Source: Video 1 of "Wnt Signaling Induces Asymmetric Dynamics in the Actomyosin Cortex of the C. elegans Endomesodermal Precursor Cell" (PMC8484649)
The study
The authors film the actomyosin cortex in early C. elegans embryos, focusing on the division of the endomesodermal precursor EMS into MS (anterior) and E (posterior), and test the role of Wnt signalling in it.

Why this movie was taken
It is the basic description of both cortical markers in one developing embryo, with no RNAi or ablation mentioned; the strain is probably RJ012. Non-muscle myosin NMY-2 is tagged with GFP at its own gene (green); Lifeact::mKate2 binds F-actin (red). Three stacked panels show the same embryo: NMY-2 (top), Lifeact (middle), merge (bottom). AB is on the left and P1 on the right at the two-cell stage. A thin oval is drawn around the embryo. A dotted outline marks P1 in the first frame and P3 in the last; the late arrow marks E. The printed clock runs 0-58 min, about 2 min per frame, from after the first until after the third round of divisions. Scale bar 10 µm. Whether frames are projections or single planes is not stated.

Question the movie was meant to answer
How are cortical NMY-2 and F-actin distributed among the cells as the early embryo divides?

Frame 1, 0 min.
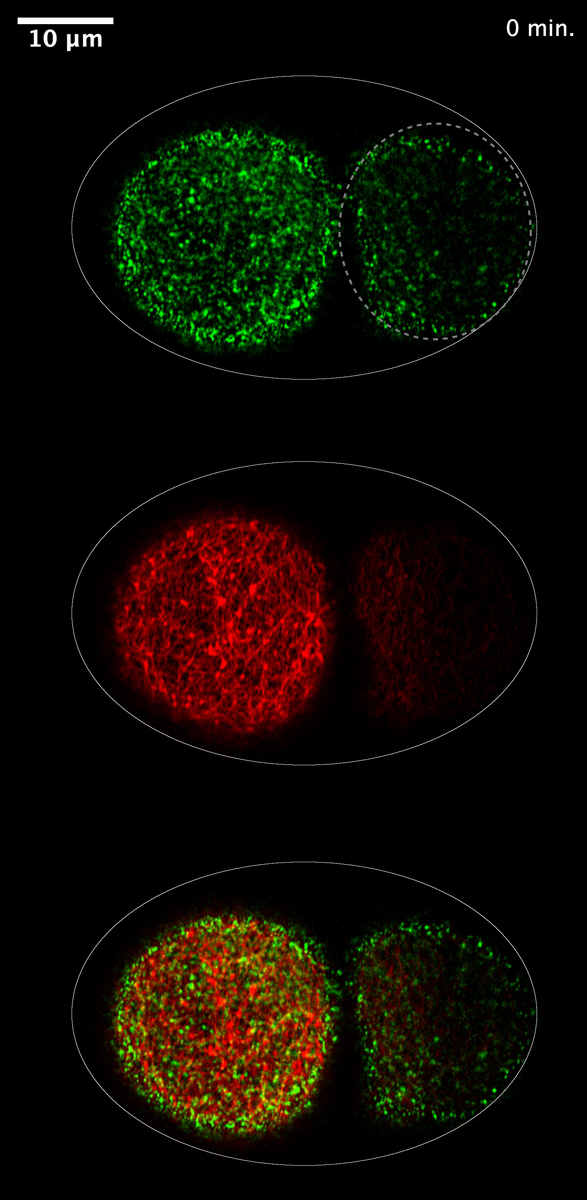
The actomyosin cortex is a thin layer beneath the plasma membrane, in which non-muscle myosin II (NMY-2) pulls on actin filaments to generate the tension that shapes, polarises and divides each cell. In the one-cell C. elegans embryo, earlier work shows that RhoA-driven contractility and PAR polarity send this cortex flowing toward the anterior, so the first division shares it unequally between AB and the germline precursor P1. P1 then produces EMS and P2. P2 signals to EMS through Wnt, and EMS divides into MS and E. The movie sets the baseline: which cells hold how much cortical myosin and actin through these rounds.

The embryo now has two cells, and neither shows a furrow or contractile ring, so both are between cytokineses. AB carries a dense F-actin meshwork with thicker nodes, and closely packed NMY-2 puncta. P1 has sparser NMY-2 and far less F-actin, and both thin out toward its posterior, suggesting that P1 is itself already polarised. The difference is steeper for actin than for myosin. Inheritance of the anterior-enriched cortex probably explains much of it, though different local actin assembly could contribute, and P1's curvature away from the focal plane could exaggerate its dim posterior.

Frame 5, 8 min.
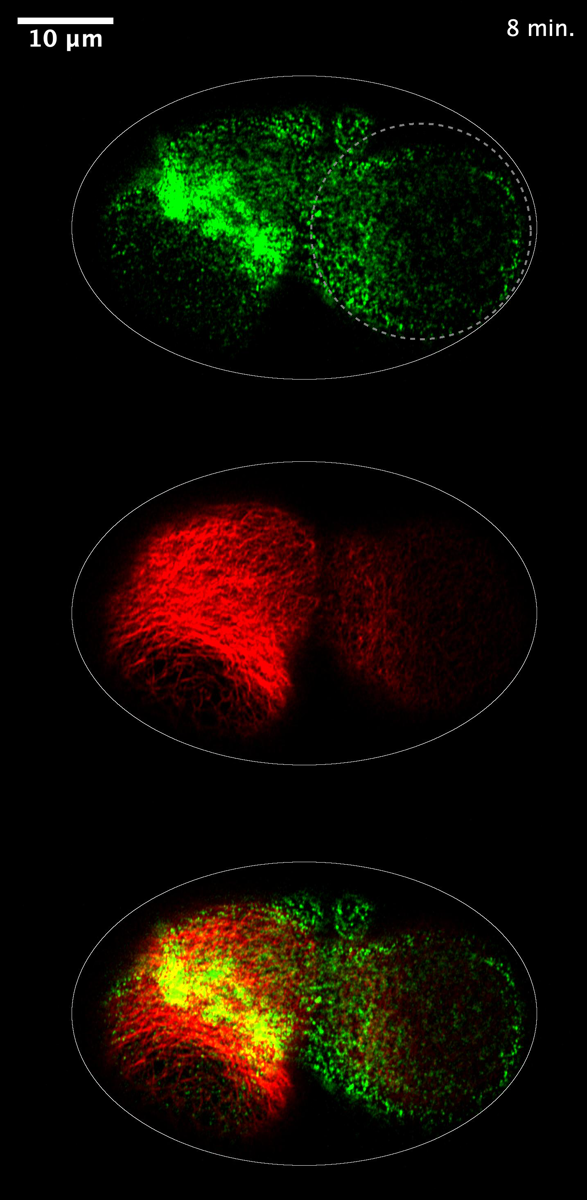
AB has moved into cytokinesis, while P1 has sharpened its own polarity and has not yet started to furrow. In AB, NMY-2 stays spread as puncta through 4 min, thins with a faint patch at 6 min, then condenses by 8 min into an oblique band between the future daughters. Actin filaments line up largely along this band, and one pole is left with sparse myosin and a loose actin mesh. In other animal cells, anaphase spindle signals activate RhoA at the equator, which recruits myosin and drives actin assembly; converging cortical flow probably adds to it and aligns the filaments, but 2-min sampling cannot separate flow from local recruitment.

In P1, NMY-2 gathers in the half facing AB, with a clear edge by 4–6 min that softens by 8 min, while actin stays much weaker than in AB. This supports renewed polarity in P1, beyond inheritance or curvature alone, probably through PAR-guided anterior flow. AB leading P1 fits their known asynchrony.

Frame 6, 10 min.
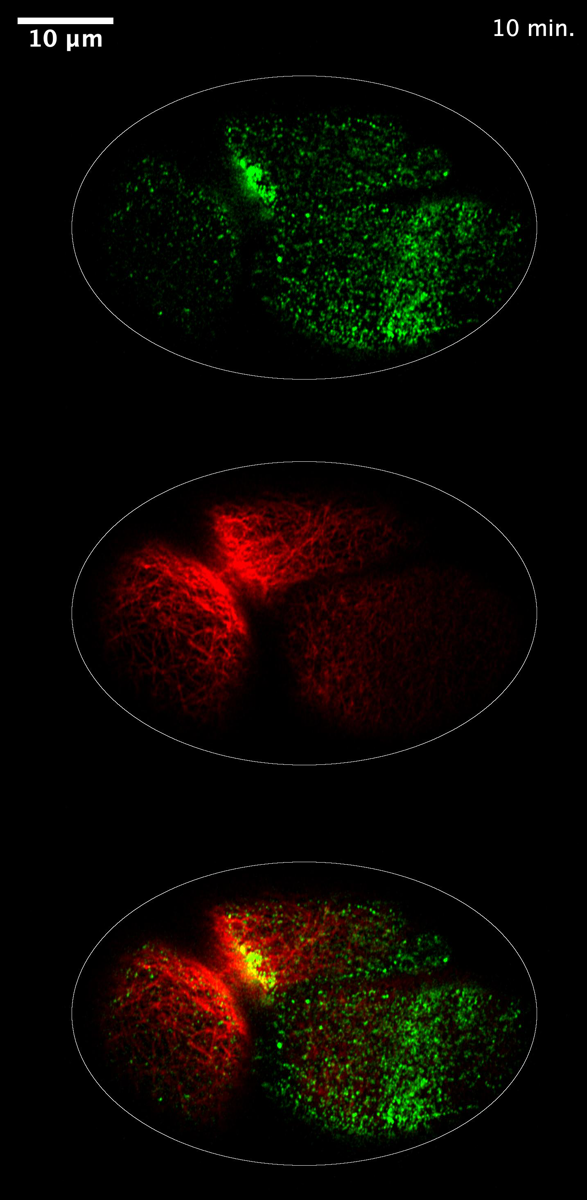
AB's contractile ring has closed down far enough to separate two daughters at this surface: ABa at the anterior end and ABp, which now reaches back over P1. NMY-2 has collapsed from the broad equatorial band to a compact patch on ABp's edge at the cleft, probably a remnant of the ring, and is sparse over ABa. Actin stays dense in both daughters and strongest along the edges facing the cleft, as expected if they inherited the equatorial filaments. Confinement by the eggshell and the oblique division probably push ABp backward.

P1 has moved from polarity to cytokinesis. Its NMY-2, richest next to AB at 8 min, now forms a transverse band about 60% of the way from AB to the posterior pole, without a clear furrow. Spindle-directed RhoA activation probably places it, by local recruitment, flow or both. This moderate offset predicts an EMS somewhat larger than P2. Actin shows no comparable band and stays richest beside AB, so P1 concentrates myosin on a much sparser actin network than AB did.

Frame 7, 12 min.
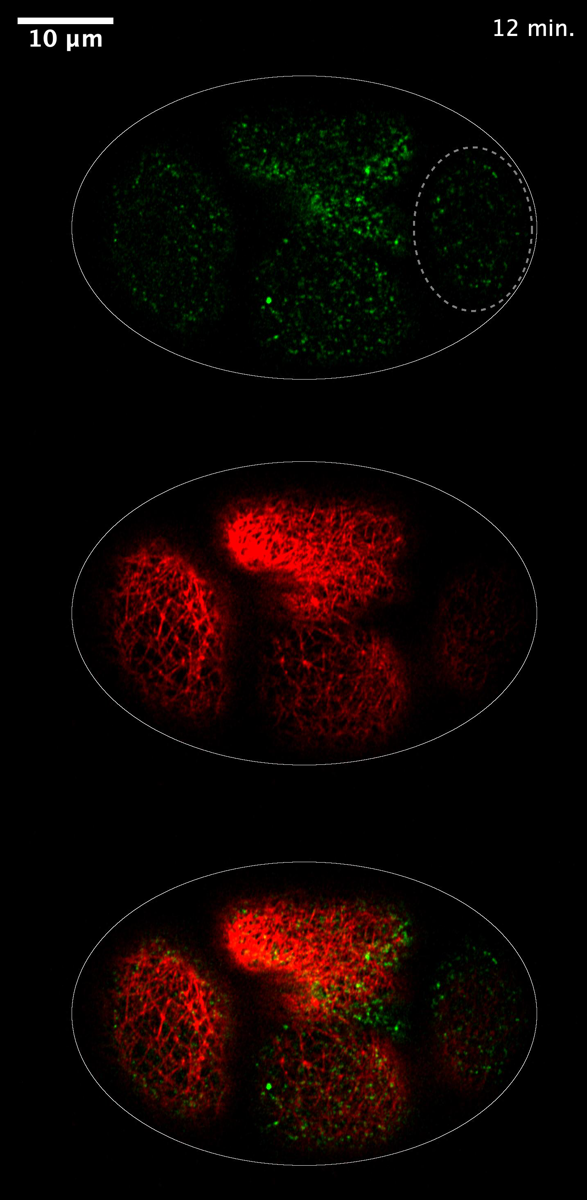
P1 has divided within this 2-min interval, giving the four-cell embryo. The earlier band predicted the outcome: a large EMS lies under ABp, and a small germline cell, P2 (outlined), sits at the posterior end with a clear gap between them at this surface. P1's NMY-2 band is gone, as expected once a ring finishes constricting and myosin leaves the cortex, leaving EMS and P2 with scattered puncta.

Actin now separates the sisters. EMS has a coarser, brighter mesh with nodes than P1 showed, while P2 stays dim. EMS probably inherited P1's richer anterior cortex and assembled more filaments, though a change in focus could add to the gain and P2's curvature to its dimness.

In the AB daughters, NMY-2 has left ABp's cleft patch, yet dense actin persists at ABp's anterior end, so actin outlasts the myosin there. ABa's cleft-edge bundle has loosened into an open network, probably as the division cortex remodels for interphase.

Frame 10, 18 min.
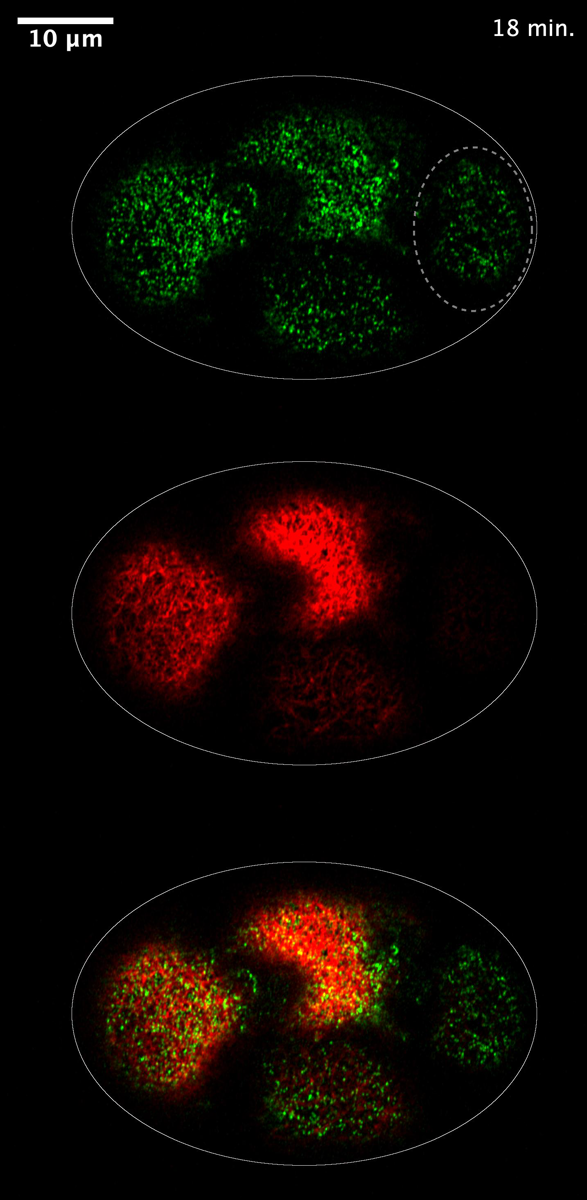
The four-cell embryo is reloading its cortex with myosin, probably as the cells approach their next mitosis, since no furrow or band is visible yet. NMY-2 puncta multiply first in the AB daughters, clearly by 16 min, and by 18 min in EMS and P2 too. In ABp, the rise begins in the lobe nearest EMS and then spreads. Global RhoA activation could drive it, though these markers do not report RhoA.

Actin divides along lineage instead. ABa's long bundles give way to a finer, denser mesh and ABp stays densest, while actin declines in EMS and nearly vanishes from P2. Because NMY-2 rises in those same two cells, loss of focus is unlikely, and lineage-specific actin assembly or turnover seems more likely than inheritance alone. EMS's brighter mesh at 12 min was therefore partly transient.

Within ABp the two markers are also offset: myosin-rich, actin-poor cortex lies along its posterior side, facing P2, suggesting that local actin density does not by itself determine where myosin accumulates.

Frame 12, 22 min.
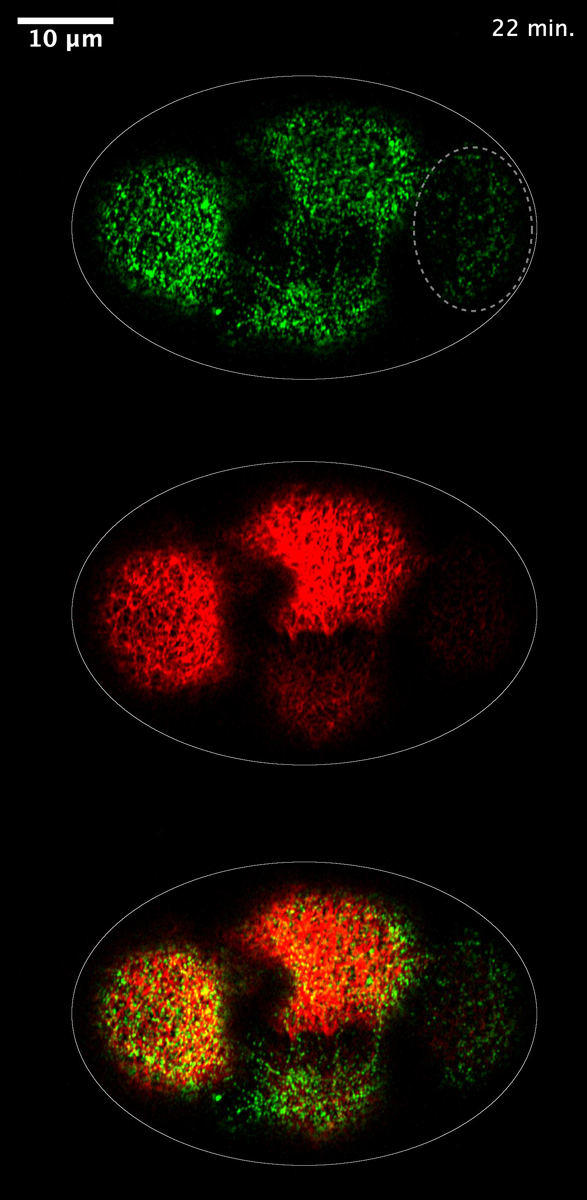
The AB daughters keep strengthening their cortex, probably on the way into mitosis, though neither has formed an equatorial band. ABa gains both markers: its NMY-2 puncta become denser and its actin thicker and brighter, especially along the side facing ABp and EMS. In ABp, NMY-2 forms coarser foci at 20 min and then a finer, more even pattern, while actin spreads over most of the posterior side that was myosin-rich but actin-poor at 18 min. That offset was therefore largely temporary; actin may have assembled there or flowed in, or the cell surface may have shifted.

In the P1 daughters, myosin changes faster than actin. NMY-2 concentrates into a smaller patch of EMS by 20 min, then is richest away from ABp by 22 min, leaving sparse strings of puncta near the contact. This could reflect cortical flow or a changing contact with ABp. P2's NMY-2 peaks at 20 min and falls by 22 min, while its faint actin recovers slightly, suggesting a pulse rather than steady loading. Actin still divides by lineage.

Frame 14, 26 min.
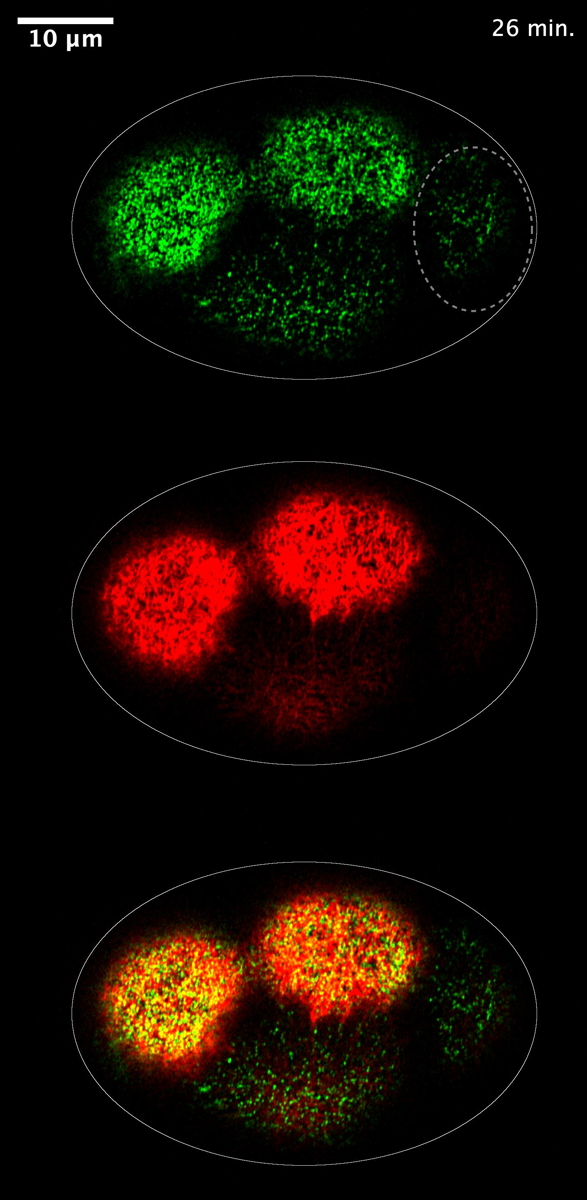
The AB daughters are rounding up, probably for mitosis, while EMS spreads over more of the imaged surface. ABp draws in its anterior lobe and loses the concave side facing ABa by 24 min, becoming a compact oval by 26 min. ABa also loses its flat side toward EMS. NMY-2 and actin become denser in both cells and overlap extensively. In other animal cells, mitotic RhoA activity stiffens the cortex and rounds the cell; that probably applies here, with no equatorial band yet.

ABp keeps tapered actin spikes on its EMS-facing edge, and one thin thread extends over EMS by 26 min. These could be retraction fibres held by adhesion as ABp pulls back, or active protrusions.

EMS gains area but not cortical density: its concentrated NMY-2 disperses into separate puncta over faint actin, through dilution, turnover or both. P2's slight actin recovery was temporary, and its NMY-2 persists in a smaller patch, so the suggested pulse remains uncertain.

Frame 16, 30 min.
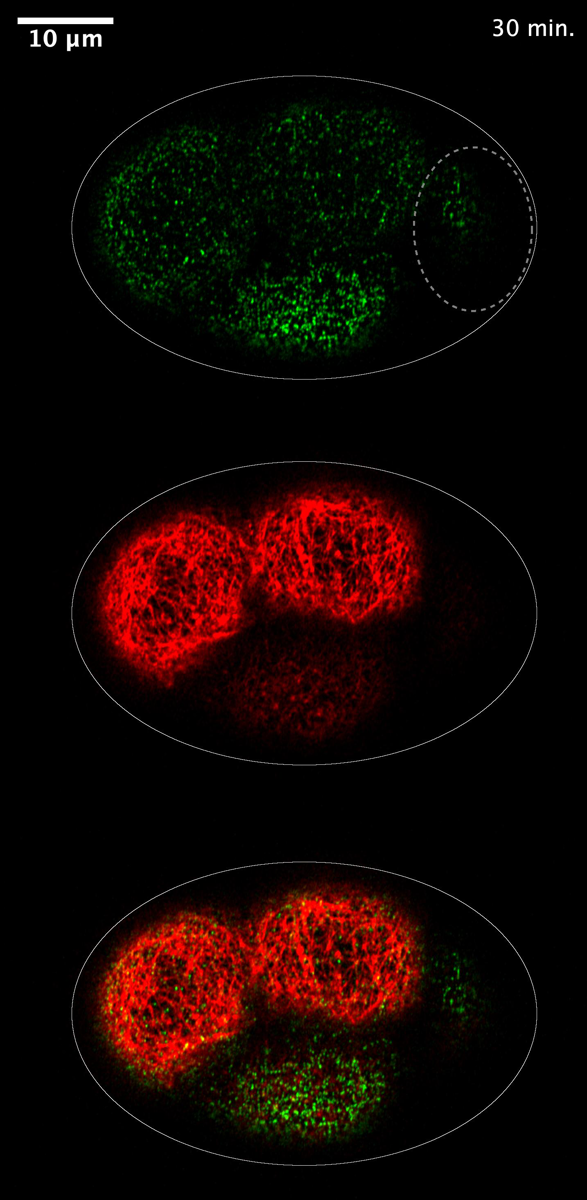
ABa and ABp abruptly unload myosin while keeping most of their actin, probably as they pass from mitotic rounding toward anaphase. NMY-2 is still dense in both at 28 min but falls by about 80% to sparse puncta by 30 min. Their actin falls only by about a quarter, opening from a packed mesh into long, crossing bundles with thinner central regions. Actin remains in sharp focus and NMY-2 rises in EMS, so defocus or bleaching is unlikely. Neither cell has an equatorial band, but AB also lost NMY-2 at 6 min, just before its band formed, so a similar reset of RhoA-driven contractility probably precedes cytokinesis here. Earlier work saw myosin structures on the free surface dissipate around mitotic onset in these embryos (PMC6776615), so the exact cell-cycle stage stays open. ABa also regains a straight, actin-lined side facing EMS, which fits a softer cortex flattening against its neighbour.

EMS does the opposite: still spread at 28 min, it becomes more compact by 30 min, with denser NMY-2 but only modestly brighter, more punctate actin. It is probably rounding later than its AB neighbours. ABp's thread over EMS has gone, and P2's myosin patch shrinks.

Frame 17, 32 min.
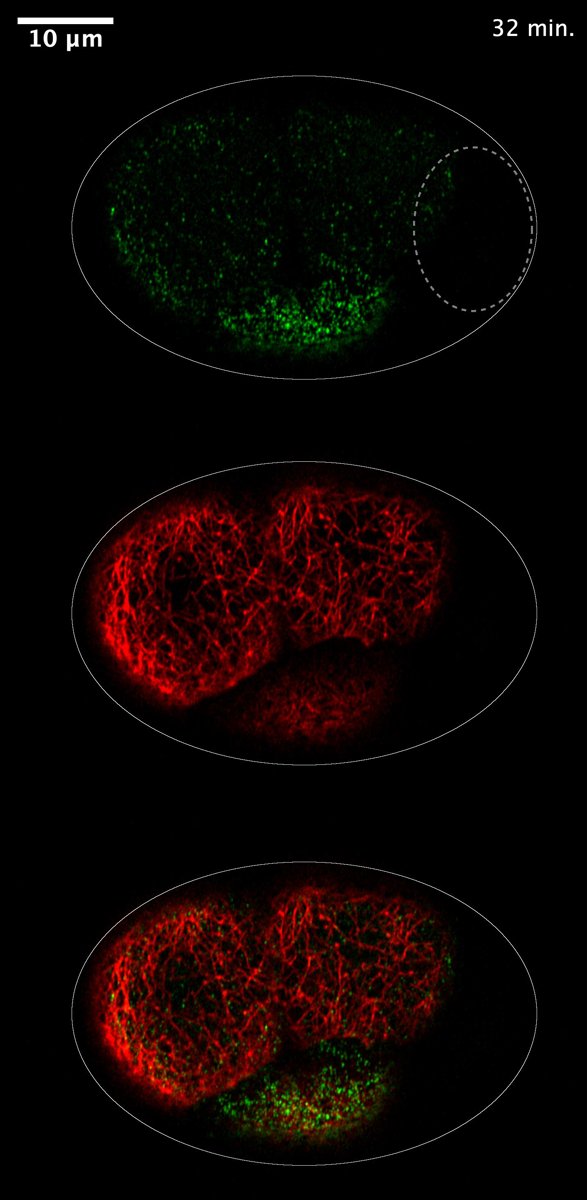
ABa and ABp have relaxed further, and their actin now follows the myosin down: NMY-2 stays sparse, while mean actin signal falls by more than half in 2 min, leaving long, thin filaments and scattered nodes. EMS actin rises over the same interval, so this is not bleaching. Spreading of the two cells dilutes their cortex but explains only part of the drop, so filament turnover probably contributes. Actin therefore outlasted myosin here by only about 2 min. ABa keeps its densest bundles around the anterior margin, with a cleared area inside. Both cells spread, ABa pushing beside EMS and ABp extending over P2, as expected if a softer cortex yields to pressure inside the eggshell.

Still no equatorial band appears. Earlier work shows that ABa and ABp divide roughly left-right, so in this apparent side view we probably look down on a spindle pole, with the ring forming out of view. Polar relaxation would then explain the central clearing.

EMS, squeezed into a smaller visible area and indented by ABp, holds dense NMY-2. Its actin brightens modestly away from ABp, while myosin puncta also occupy the actin-poor side. This supports later mitotic loading, though compression could contribute. P2's myosin patch is no longer visible, possibly because ABp now covers it.

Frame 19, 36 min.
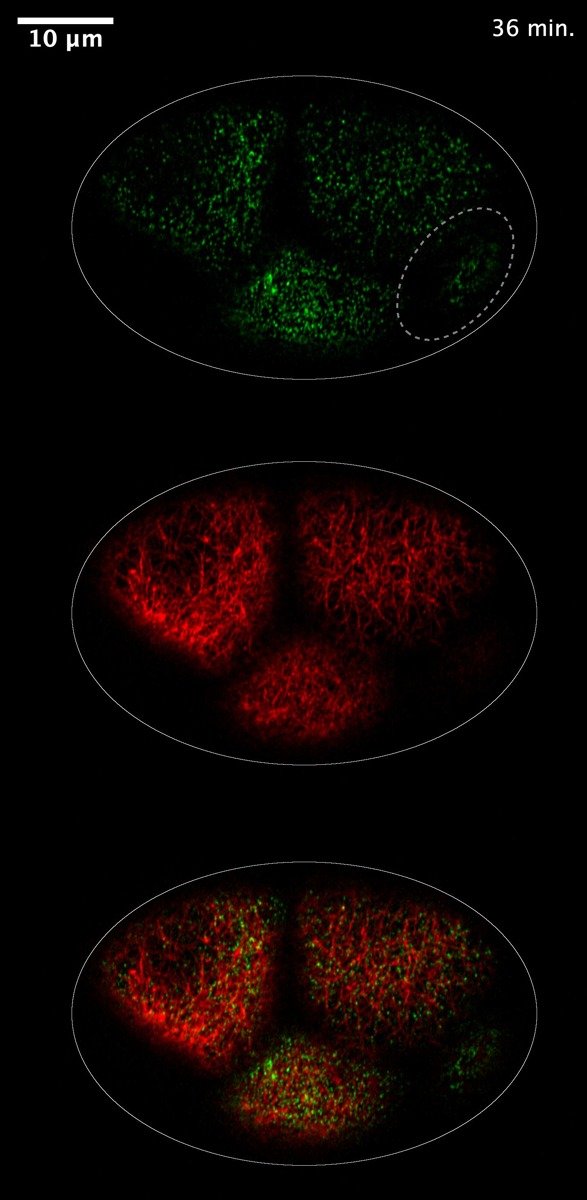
EMS is probably finishing mitotic rounding and beginning to polarise before it divides. It loses ABp's indentation and becomes a compact oval with its densest, most even NMY-2 at 34 min. By 36 min it has expanded toward the cleft between the AB-derived cells, and NMY-2 has thinned, staying richest in its anterior half. Its actin meanwhile becomes a brighter, finer filament mesh and takes on the same bias: both markers are even along the cell at 34 min and about 1.3 times stronger in its anterior half at 36 min. Anterior-directed cortical flow would carry both together; unequal turnover could also do it, and a posterior half curving away from focus would dim both. No furrow or band has formed.

The AB lineage rebuilds its cortex. NMY-2 puncta return, actin closes into finer networks, and a broad cleft separates the anterior and posterior cells. These are probably newborn daughters of ABa and ABp, although their ring was never visible. The anterior cell keeps an actin clearing, with myosin densest facing the cleft.

P2's NMY-2 patch reappears beyond the ABp-derived cell and persists with barely detectable actin. This fits temporary covering at 32 min, though renewed recruitment is possible.

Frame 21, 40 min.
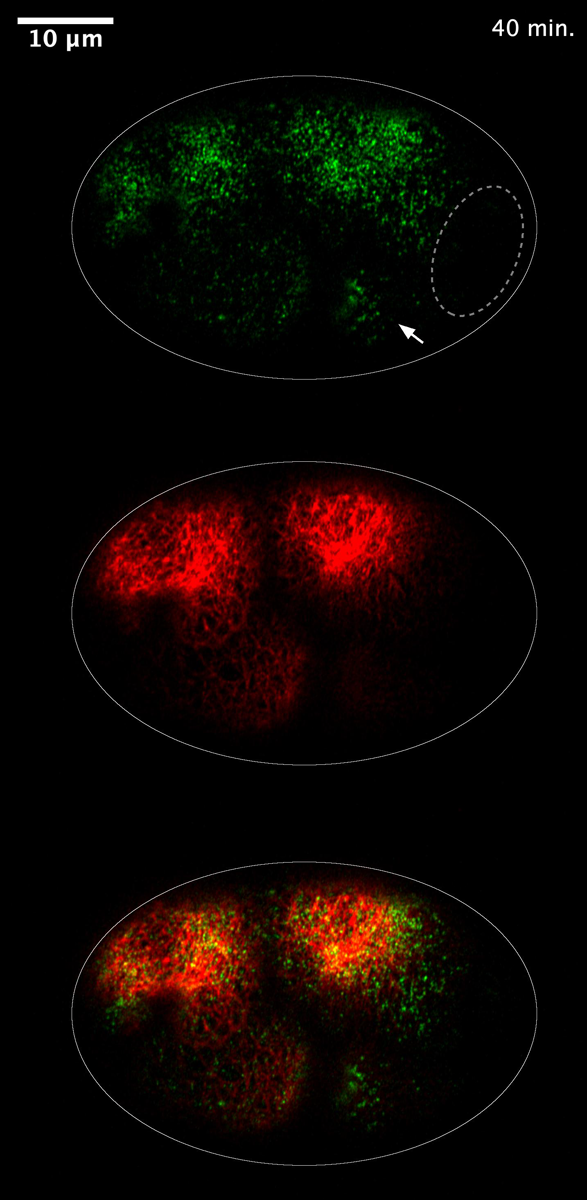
EMS has divided into a larger visible MS and a posterior E (arrowed), and the division widens an actin difference between its two ends. At 38 min EMS lengthens along the embryo axis. NMY-2 lies over its anterior half and in a narrow transverse line behind the middle, with blurred actin between, probably a furrow sinking out of focus. By 40 min a gap separates the daughters: MS has an open actin mesh and sparse NMY-2, while E has about a third of MS's actin and a myosin patch facing MS, probably left from the furrow. The mild anterior actin bias at 36 min has thus grown during division, by anterior-directed flow or unequal turnover. Wnt from P2 could bias either, as Wnt polarises cortical actin assembly in dividing Q neuroblasts (PMC8885824), but this movie does not test that.

The AB-derived cells reload myosin by 38 min, in the anterior one densest along its edge facing the cleft. Their actin then brightens strongly by 40 min, as myosin gathers further inside the surface. This fits earlier work in which myosin flows from cell contacts toward the centre of the free surface at this stage, in every cell except P2 (PMC6776615), though 2-min sampling cannot show the flow. In the posterior cell, actin gathers toward the anterior, leaving myosin-rich, actin-poor cortex behind, so the two markers separate again. P2's myosin patch fades, but its division is not visible here.

